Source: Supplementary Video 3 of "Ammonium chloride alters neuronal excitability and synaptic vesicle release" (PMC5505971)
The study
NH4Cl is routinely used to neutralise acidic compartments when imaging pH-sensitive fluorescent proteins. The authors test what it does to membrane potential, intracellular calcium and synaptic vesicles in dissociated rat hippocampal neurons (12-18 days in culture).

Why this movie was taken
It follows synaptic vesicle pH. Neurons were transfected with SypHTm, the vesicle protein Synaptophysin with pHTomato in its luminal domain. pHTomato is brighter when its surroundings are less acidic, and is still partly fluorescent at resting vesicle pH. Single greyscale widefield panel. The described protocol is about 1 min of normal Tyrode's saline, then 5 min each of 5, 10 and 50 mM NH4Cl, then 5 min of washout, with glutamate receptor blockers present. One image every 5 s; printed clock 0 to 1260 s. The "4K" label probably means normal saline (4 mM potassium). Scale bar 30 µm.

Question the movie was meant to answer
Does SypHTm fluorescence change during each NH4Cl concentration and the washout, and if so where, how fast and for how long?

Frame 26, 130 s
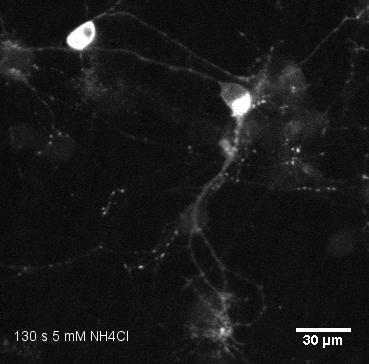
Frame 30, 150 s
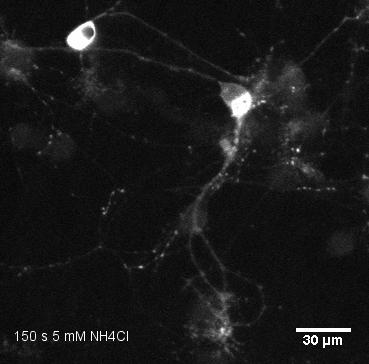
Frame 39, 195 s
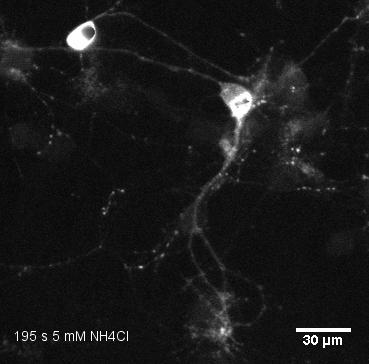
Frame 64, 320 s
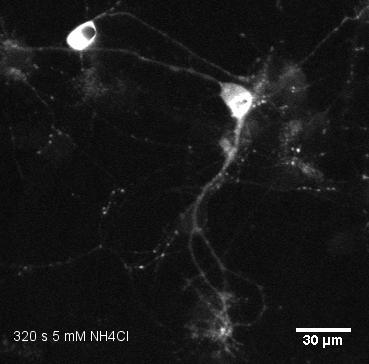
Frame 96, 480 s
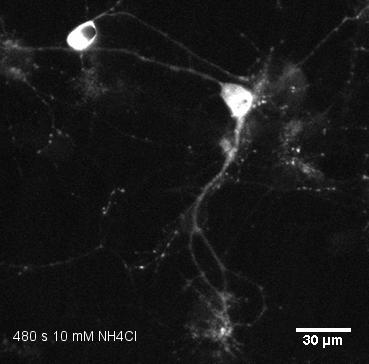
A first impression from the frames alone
A dim, SypHTm-poor patch opens with ammonium, widens at the 10 and 50 mM steps and closes on washout. Seen: the patch appears by 125 s, grows to about 7 µm by 195 s, widens after the 10 and 50 mM switches, breaks the bright rim in 50 mM, and is nearly gone by 1260 s. It opens in a part that was already saturated, while the less bright, mottled part of the same soma brightens into saturation. A membrane probe that should only brighten as pH rises therefore appears to lose signal locally, reversibly and in step with ammonium. Known: trapped NH4+ can draw water into acidic organelles, and NH4Cl can change cell volume. Inference: a reversibly swelling compartment or nucleus could push labelled membrane aside. A strong alternative not raised in the notes is a non-monotonic readout, in which the brightest pixels overflow or wrap to dark values so that the hole simply tracks excess brightness. Opening in the brightest part fits that as well as it fits Golgi swelling, and fits a plain nuclear shadow less well.

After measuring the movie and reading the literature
Dark hole in over-bright neuron, probably imaging artefact
A dark hole that opens in one over-bright neuron when ammonium is added, with smaller ones in a second, is probably the imaging system misreporting its brightest spots, because the glow just outside the hole grows brighter as the hole darkens; without the raw camera values this is not proven.

The observation is right; its biological reading is probably wrong. The evidence is one movie. Both of its saturated somata (2 of 2) develop dark patches: a large one of about 7 µm in the upper-left cell, and a few small spots in the other. The large patch opens at about 115-125 s, barely widens at 10 mM, widens at 50 mM and closes on washout, with a brief partial reopening in plain saline near 1185 s.

What cannot be tested should come first. Raw camera values, a lower exposure and a volume marker are not available. My fast-flicker test was inconclusive. A claim in my first draft, that the patch is darker than the space outside the cell, failed a proper retest: 6 of 177 patch pixels against 1 px outside, none against 3 px.

The best remaining evidence is the glow just outside the cell beside the patch. If labelled membrane had been pushed away there, that glow should fall or rise less. Instead, 103 of 105 pixels brighten in 50 mM, by a median 2.31-fold, against 1.64-fold far from the patch. In a simple model a cavity lowers this glow when blur is broad, but not when it is very narrow, and drift may add to the near-far difference. The patch also darkens as the cell's own halo and distant boutons brighten (rho -0.93 and -0.97), including through the late bump. That bump is not decisive: pH or leftover ammonium could drive both, and the paper's pH trace has late structure as well. The second soma's spots follow that cell's own halo (-0.83), not the first patch (-0.15).

Several measurements go the other way. At frame 150, 29 of 177 darkened pixels were not saturated in saline, and 10 should have stayed within range after a 1.9-fold rise; they lie along the right edge. The second soma's spots close while its saturated area grows (+0.61). Opening and closing differ modestly. Video 1 has many white pixels and no holes, and the saturated soma in Fig. 4A shows none.

I therefore put an imaging rollover of some kind at about 83%, and a swelling compartment or nucleus at about 12%. A strict pixel-by-pixel rollover is not enough; the component responsible is untested. Dark centres in overexposed sensors are known in another camera type; reversible vacuoles are known, but after hypotonic shock and more slowly.

The paper does not mention the patch, and Fig. 4B measures boutons. The useful point is narrow: somatic brightness in these two cells should not be quantified.

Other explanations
Swelling acidic compartment or vacuole, or a nucleus displacing label (about 12%). For: reversible, timed with ammonium; shading grades from the thick side as a real cavity might; points (a)-(c) above; the level-45 cell edge moves out 1.7 px in 50 mM, although brightening alone moves such an edge. In the paper, cytosolic pH (Fig. 2D) also steps and shows small late washout structure, so a pH- or ammonium-driven compartment could share the late reopening. Against: glow beside the patch rises; near-total local signal loss in widefield; second soma's patches fade through constant-label ammonium with its own halo.
Simple digital wrap from maximum to zero (about 2%): values pass smoothly 255, 171, 131, 103, 75, 69 across sampled pixels, which does not suit a wrap; display rescaling could blur it. Also an artefact.
Fixed nuclear shadow revealed by contrast (about 2%): a faint dip (235-239 in 253) exists at the site in saline, but its reading falls over threefold in absolute terms, so a fixed shadow fails.
Focus, drift, bleaching (about 1%): drift at most 0.7 px; bleaching cannot reverse.

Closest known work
PMC6386896 (opened, passages): 'black sun' effect, an over-exposed source reading dark at its centre in a CMOS sensor. Same: dark region inside saturation. Differs: sun sensor, CMOS; the camera here is unidentified and mentions EM gain.
PMC11599563 (opened, passages): reversible vacuoles after hypotonic shock, about 30 min or longer in the studies it tabulates. Same: reversible cavities. Differs: no ammonium match in the passages returned, not neurons, slower than the about 1-2 min here.
PMC5505971 (opened): source; reports the bouton course that the patch mirrors.
PMC10139143 (abstract only): hepatocyte vacuoles after ammonium acetate in mice.
What is left as new: only the description of the patches in this one movie. No biological claim remains.

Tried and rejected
- 'Patch darker than outside the cell': withdrawn after retest (6 of 177 pixels at 1 px, 0 of 177 at 3 px).
- Rim moving outward 3.9 px against 1.7 px for the edge: fits a brightness contour, but a cavity pushing towards the edge could give it too; not counted.
- Fast lamp-flicker sign test: 9-frame median detrend gave -0.27, but 5- and 9-frame shift-null tests were inconclusive and the rim control failed too.
- First-opened pixels close last (rho -0.95, n=104): true of any growing and shrinking spot.
- Row-wise readout smear: gradient is mainly vertical (about 3 against -1 grey levels per px), although the darkened edge pixels lie on the right; unresolved.
- Other movies as controls: other dyes, unknown raw levels.

